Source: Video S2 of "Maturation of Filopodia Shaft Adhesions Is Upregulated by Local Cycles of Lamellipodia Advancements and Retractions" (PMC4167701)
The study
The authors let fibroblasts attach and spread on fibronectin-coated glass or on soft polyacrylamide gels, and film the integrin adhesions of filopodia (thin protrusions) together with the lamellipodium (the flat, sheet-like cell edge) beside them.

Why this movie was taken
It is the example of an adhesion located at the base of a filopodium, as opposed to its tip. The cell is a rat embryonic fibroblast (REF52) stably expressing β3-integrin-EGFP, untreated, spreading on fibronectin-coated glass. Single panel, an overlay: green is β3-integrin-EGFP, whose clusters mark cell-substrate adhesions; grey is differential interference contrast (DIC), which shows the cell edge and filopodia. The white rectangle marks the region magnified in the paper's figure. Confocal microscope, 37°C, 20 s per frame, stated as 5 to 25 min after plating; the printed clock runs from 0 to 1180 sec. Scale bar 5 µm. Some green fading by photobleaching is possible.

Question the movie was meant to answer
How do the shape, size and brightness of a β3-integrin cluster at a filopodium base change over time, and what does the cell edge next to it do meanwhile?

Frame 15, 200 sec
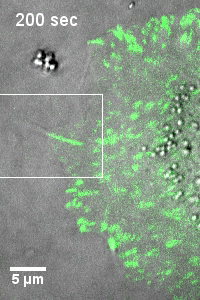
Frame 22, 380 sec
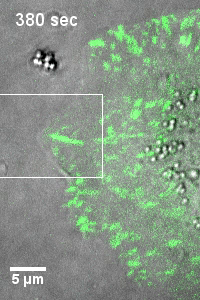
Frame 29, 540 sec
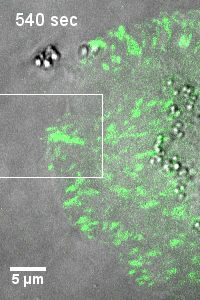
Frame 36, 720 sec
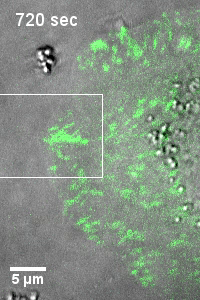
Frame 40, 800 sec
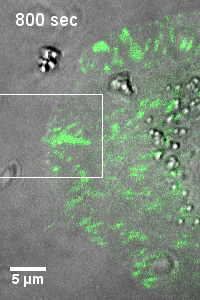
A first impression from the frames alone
Ruffles seem to travel repeatedly along the edge in one direction, past the base adhesion, roughly every 5 minutes. The notes treat the DIC ridges as separate ruffles, but in order they look like recurring waves. At 480 sec a ridge lies on the lobe-facing side of the boxed adhesion; at 500-560 sec it is on the corner-facing side, at 620 sec in the bay and at 660 sec at the upper corner. A second runs round the adhesion at 740-780 sec, with a ridge at the corner by 840 sec. A third sequence may go from the lobe edge at 1000 sec to the bay at 1080 sec and the corner edge at 1180 sec. Passages at the adhesion fall near 490, 770 and about 1060 sec; earlier ridges at 160 and 240-300 sec fit the order less regularly. The first clear wave covers very roughly 8 µm in 160 sec, or about 3 µm/min. Lateral protrusion waves are known from other spreading cells. What is new here is the possible fixed direction and the repeated passage around a stable integrin anchor without moving it. The inference is that an excitable actin wave pays out sheet stepwise, and the anchor decides where the gain is kept.

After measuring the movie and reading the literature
One edge fold slid sideways near an adhesion
In one spreading fibroblast, one thin fold of the cell edge (1 of 6 candidate sequences) clearly slid about 9 µm sideways from beside a stable adhesion to a corner of the cell, but the film does not show a regular five-minute, one-way wave that builds the cell edge.

A regular one-way wave is not supported: the tests for a period and for direction at longer lags came out against it. What remains is one clear sideways run of an edge fold among six candidate sequences, in one cell.

A spreading fibroblast pushes out a thin sheet whose rim sometimes folds into ruffles. The first reader proposed that ruffles run repeatedly from a lower lobe, past a stable integrin adhesion, to an upper corner about every five minutes, adding sheet in steps.

The folds are real. The red channel isolates the DIC image, and thin folds lie on the outline, distinct from drifting debris. I traced the edge in all 51 real time points and followed fold brightness along it. One fold slides from just beyond the adhesion at 500 s to the corner by 660 s, 9 µm at 3.5 µm/min. Its earlier crossing of the adhesion is inferred, since the lobe side was lit all along at 480 s. A second fold probably crosses at 760-780 s. A third sequence shows nothing at the adhesion, one earlier ridge drifts slightly back, and two do not connect. The adhesion stays put.

Passages near 160, 240, 480 and 760 s are 80, 240 and 280 s apart, with no dominant autocorrelation peak. Consecutive frames favour the corner (p about 0.01-0.02, correct on synthetic waves), but the bias is lost without the two waves and in four narrower ranges, absent at 40 s, opposite at 60 s, and not significant at fixed speeds. Edge velocity has no lateral direction.

The growth model fits one step only. The bay gained most at 240-380 s, before the clear waves; wave A brought no gain and wave B did. Nothing here reports actin, so excitability and any role of the anchor are untested.

One of four other movies shows a similar sideways ruffle, on soft gel, in a cell described as lacking stable adhesions. S3 is equivocal; none was seen in sampled frames of S1 and the ML-7 movie. Repeated one-way passage was seen in none.

Fig S1, the figure of this movie, shows adhesion growth and the filopodium bending near 200 s, which may account for some early ridges. Figs 3 and S2 analyse in-out cycles, not sideways travel. Traveling protrusion waves with 100-400 s periods are published in strongly adherent keratocytes.

My reading: irregular ruffling with an occasional lateral run, a small example of known behaviour. Faster imaging without dropped frames would test direction.

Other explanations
1. Recurrent one-way lateral wave, undersampled (about 8%). For: waves A and B, 20-s asymmetry, upward creep at 0-160 s. Against: no stable period, no late passage, one sequence drifting back, fixed-speed stack and edge velocity not significant.

2. Ruffles starting at the convex lobe and spreading both ways (about 8%). For: by eye, lower-side ridges move away from the lobe at 160-280 and 1040-1120 s. Against: below-lobe lag test not significant and of the wrong sign (+0.063, p 0.32).

3. Early ridges (160-300 s) are partly the bending, recycling filopodium. For: Fig S1 marks bending near 200 s and recycling near 370 s. A likely contributor then; cannot explain 480-780 s.

4. Debris, box-line, focus or bleaching artefact for the main events (under 5%). Folds remain after median subtraction and debris masking. Beads hide the corner after about 840 s.

5. Excitable wave paying out sheet stepwise, gain fixed by the anchor (about 4%). For: wave B coincides with a bay step (y = 112: 59 to 52 px, 720-800 s); lobe-side edge at y = 165 gains 55 to 45 px at 380-480 s, when ridges are there. Against: the bay's largest gain (90 to 61 px, 240-380 s) precedes the clear waves; wave A brings none (60 to 62 px, 480-560 s); the bay also gains 51 to 44 px at 900-1040 s without a measured passage. No actin reporter.

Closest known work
Nearest opened: PMC3086868 (keyword passages). Keratocytes at high adhesion strength show traveling waves of protrusion along the leading edge with 100-400 s periods. Same: lateral edge waves under strong adhesion, similar time scale. Differs: migrating keratocytes, edge velocity rather than DIC folds, no single named adhesion. It cites Döbereiner 2006, 'Lateral membrane waves constitute a universal dynamic pattern of motile cells', and Machacek & Danuser 2006; neither opened. Left as new: only one example of a fold sliding from beside a mature filopodium-base adhesion in a spreading REF52 cell.
PMC3305346 (opened by keyword): Dictyostelium curvature waves (10.9 µm/min relative to the cell) and protrusions as tilted kymograph streaks; different organism, faster.
PMC4289068 (abstract only): circular dorsal ruffles on fibroblasts as active-medium waves; different ruffle type.
PMC3206032 (abstract only): ventral adhesive F-actin waves; not edge folds.
PMC4167701 (source): in-out cycles beside filopodia adhesions, no lateral travel.

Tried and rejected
First kymograph without debris masking was dominated by beads at the corner, replaced in a check. Edge near y = 90 distrusted because the white box line breaks segmentation; masked for the velocity test. First S3 segmentation poor near the box, redone. Direction tested by pair flip, frame shuffle, sub-ranges, other lags, fixed-speed stack and synthetic waves; among the tests only 20-s wide-range versions favoured the corner, with no correction for the number of tests. A five-minute period was sought and not found. The rim-brightness measure was rejected as a test of absence, since it stayed low in S5.

